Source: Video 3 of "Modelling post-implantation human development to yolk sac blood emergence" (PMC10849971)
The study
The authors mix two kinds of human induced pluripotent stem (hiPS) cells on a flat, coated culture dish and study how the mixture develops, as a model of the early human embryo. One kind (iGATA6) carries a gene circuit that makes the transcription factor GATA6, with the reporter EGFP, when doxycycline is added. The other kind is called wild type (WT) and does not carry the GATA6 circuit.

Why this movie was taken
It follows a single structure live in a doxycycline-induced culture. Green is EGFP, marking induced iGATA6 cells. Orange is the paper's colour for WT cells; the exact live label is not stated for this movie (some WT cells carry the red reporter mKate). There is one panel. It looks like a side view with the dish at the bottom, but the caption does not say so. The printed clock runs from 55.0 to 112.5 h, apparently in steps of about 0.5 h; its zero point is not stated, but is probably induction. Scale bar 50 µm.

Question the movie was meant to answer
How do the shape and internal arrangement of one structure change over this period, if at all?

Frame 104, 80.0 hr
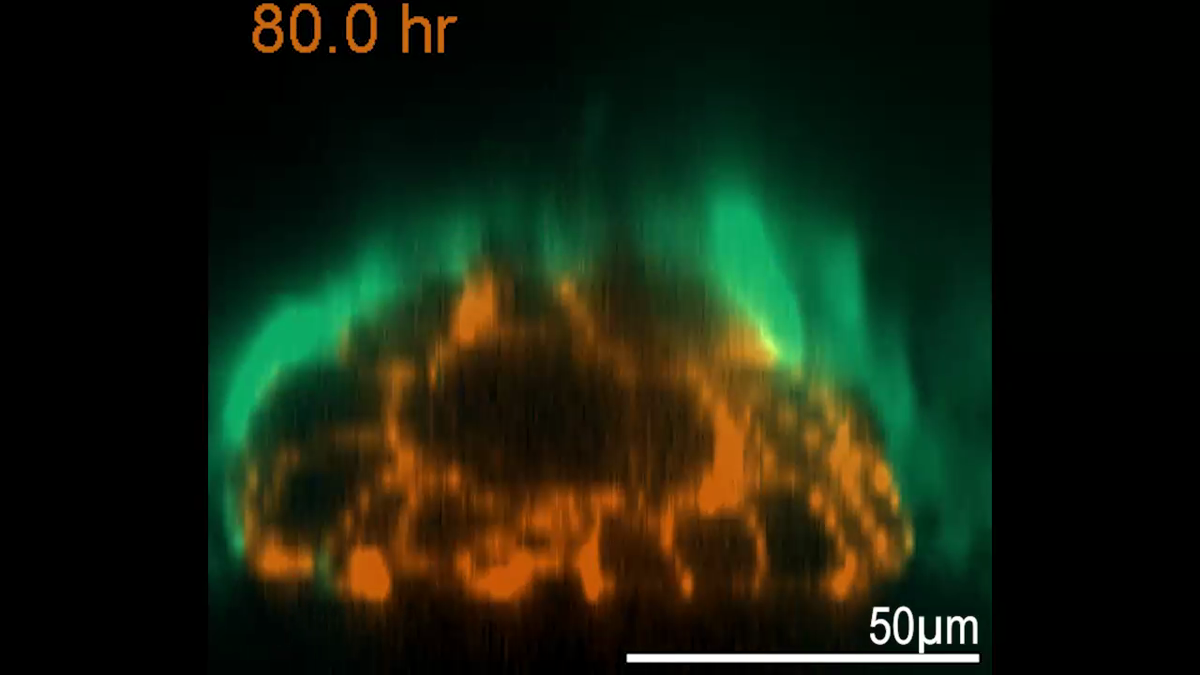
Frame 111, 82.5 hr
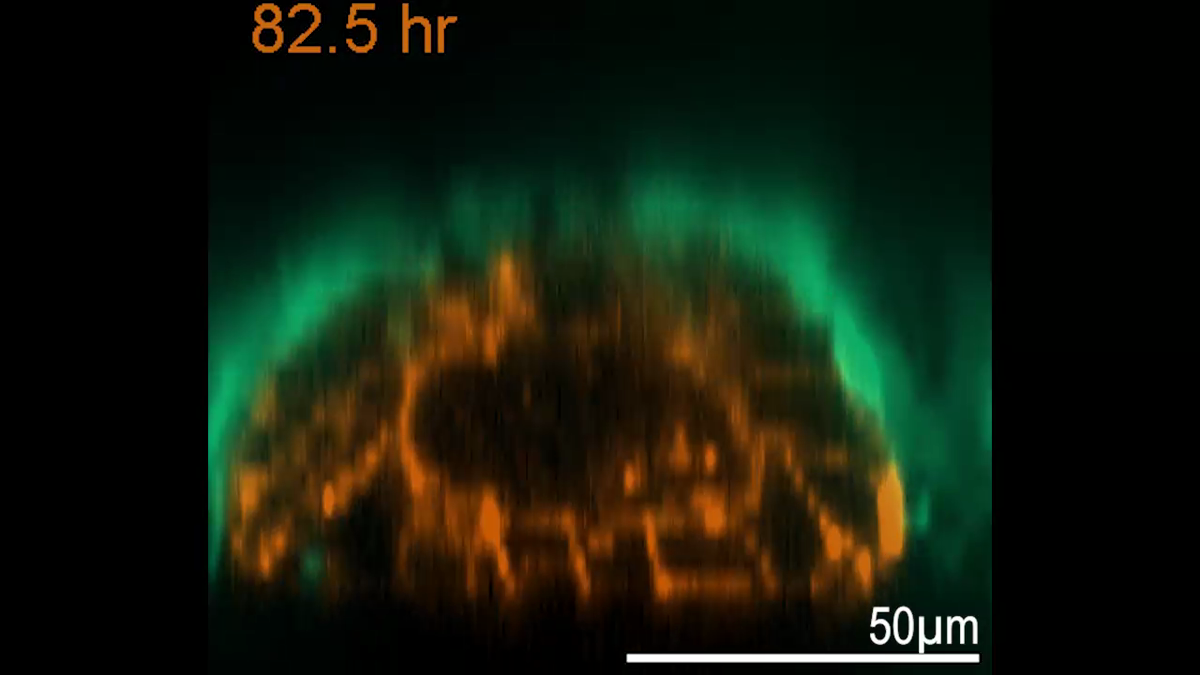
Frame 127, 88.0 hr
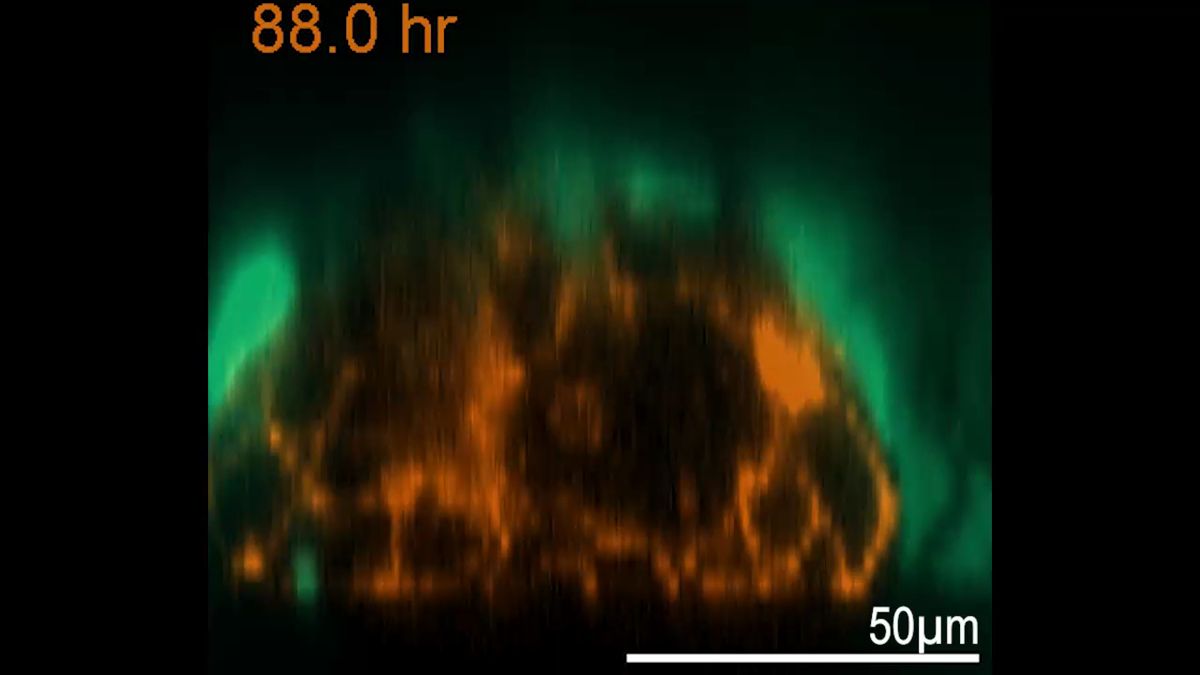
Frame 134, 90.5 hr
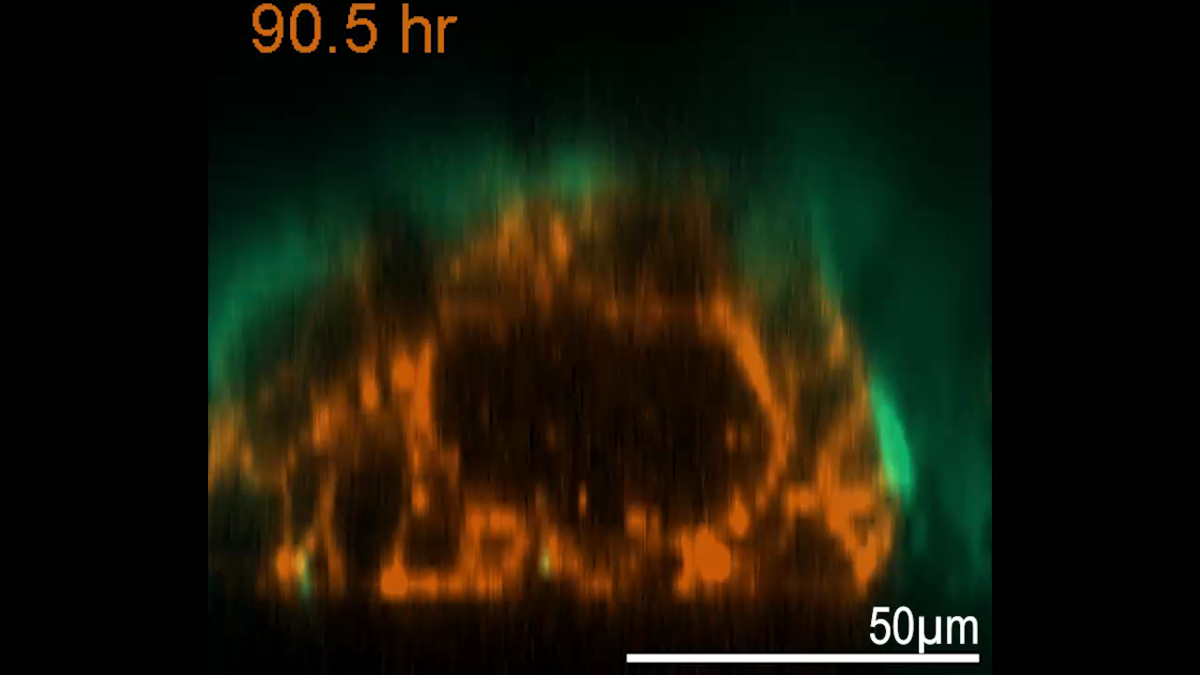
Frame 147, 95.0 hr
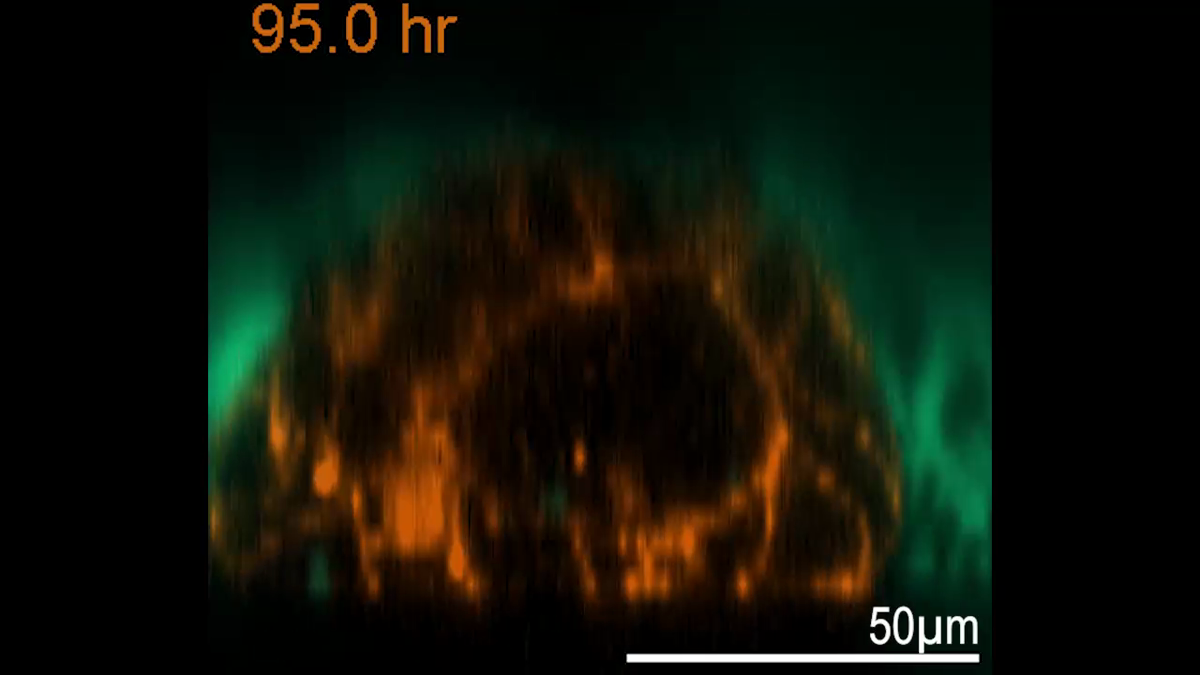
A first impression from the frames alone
Roof-floor asymmetry seems to arise by roof thickening, while the floor keeps a constant height. Seen: by rough reading, WT tissue above the lumen is about 11-13 µm thick at 80.0-86.0 h. It is about 16-20 µm from 89.5 h onward and 20-25 µm at the end. The floor stays about 14-16 µm from 80.0 to 112.5 h. Epiblast-amnion asymmetry is usually pictured as the amnion side flattening. Here the change over time is on the iGATA6-facing side, and the floor cells are still box-shaped. Inference: contact with iGATA6 cells or their matrix may make roof cells taller or pseudostratified before any floor flattening. Alternatives are axial blur that grows as the dome rises, or a more oblique roof section.

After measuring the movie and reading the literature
Roof over cavity thickens; floor also changes
In one filmed embryo model the tissue roofing the cavity went from about 12 to about 18 micrometres, but by a less direct measure it barely changed, and the tissue on the dish did not keep a constant height, so the film does not show that a lasting top-bottom difference arises by roof thickening alone.

The tests that would decide the cause cannot be run: there is no uncovered lumen to compare, no nuclear label and no third dimension, and only one structure was filmed. What follows concerns that one structure in one slice.

The first reader proposed that the roof thickens from 11-13 to 20-25 µm while the floor stays at 14-16 µm, so that asymmetry arises on the iGATA6-facing side.

The constant floor fails. Only 17 of 66 time points lie within 14-16 µm. The floor falls to about 11 µm at 84-88.5 h and is 16-18 µm from 98.5 h, although its early-to-late rise does not clear a circular-shift test (p 0.09).

The roof is partly confirmed. By two rules that use the green cap it goes from about 12 to 17-18 µm, and both rules exceed 15 µm at 2 of 18 points up to 88.5 h and 36 of 48 later. This holds when the strip is moved, green is rescaled, blur is added or only wide-lumen sections are kept. After 89 h there is no further trend. A rule based on the red signal alone gives a much weaker rise, 16.3 to 18.3 µm, above 15 µm at 10 of 18 and 32 of 48 points. The size of the change is therefore uncertain, and its exact time is not fixed.

A lasting asymmetry is not shown. The roof is more than 1.2 times the floor by both main rules at 0/8, 4/10, 10/19, 0/14 and 1/15 points in successive windows. The side wall, which also faces iGATA6 cells, has no sustained trend. The section wanders, nearly losing the lumen at 99-101 h, with an extra cell-sized profile in the roof at 94 h.

Fixed structures do show asymmetry: one structure in Video 4 has a roof 1.2-1.7 times the floor, and the paper draws taller roof cells over an ISL1 floor. None of the figures I opened plots thickness over time.

The nearest work I opened, amniotic-sac embryoids (PMC5547056), reports thinning only at the amnion pole from a columnar cyst. PMC8370770 links yolk-sac-like signals to columnar cysts. What would be new is a roof rise before floor thinning, seen here in one structure only.

Verdict: roof rise partly confirmed, constant floor refuted, contact-driven asymmetry not supported. General wall growth is the likeliest account, with section wander a strong rival.

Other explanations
1. Section wander, roof tilt or stacked cells make much of the rise, about 0.35. For: outline jumps at 86-90 h, lumen nearly lost at 99-101 h, extra roof profile at 94 h. Against: the rise persists in wide-lumen sections and late roof does not depend on lumen width. Width in one slice cannot exclude tilt out of the plane.
2. iGATA6 contact or matrix lengthens roof cells before any floor flattening (the reader's reading), about 0.08. For: fixed Video 4 has a thicker roof; yolk-sac-like medium favours columnar cysts (PMC8370770). Against: the floor also changes, the ratio excursion does not last by both main rules, the covered side wall does not follow. The required tests (uncovered cysts, partial cover, nuclear counts, full stacks) cannot be run here.
3. Blur or fading green explains the whole rise, about 0.07. For: both main rules use green, and the rule without it is weak (16.3 to 18.3 µm). Against: 1-4 µm added blur and 0.33-2x green scaling do not remove the rise.

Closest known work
Nearest: PMC5547056 (passages opened): live human amniotic-sac embryoids start as columnar cysts and the wall thins continuously only at the future amnion pole. Same: timing of two-sided asymmetry followed live. Differs: no GATA6 cells, gel culture, thinning rather than roof thickening. Left as new: a possible roof rise before any floor thinning, in one structure.
PMC8370770 (passages opened): epiblast next to hypoblast described as columnar; yolk-sac-like conditioned medium favours columnar cysts. Differs: endpoints only; direct co-culture effect not significant.
PMC10849967 (passages opened): hypoblast laminin needed for the cavity; no wall thickness in the passages read.
PMC10849971 (source, opened): end-state roof and floor identities and drawings of tall roof cells.
PMC9627701: not opened (abstract in search).

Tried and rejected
Automatic dark-region outlines and polar minimal-path outlines failed on many frames; their thickness values were not used. My first wording, a step dated to 88-90 h, was dropped: splits from 84 to 92 h do about equally well. Red half-maximum rule: noisy, but kept in the report because it speaks against a large rise. Not possible here: nuclear count per roof column, surface-normal thickness, uncovered control.

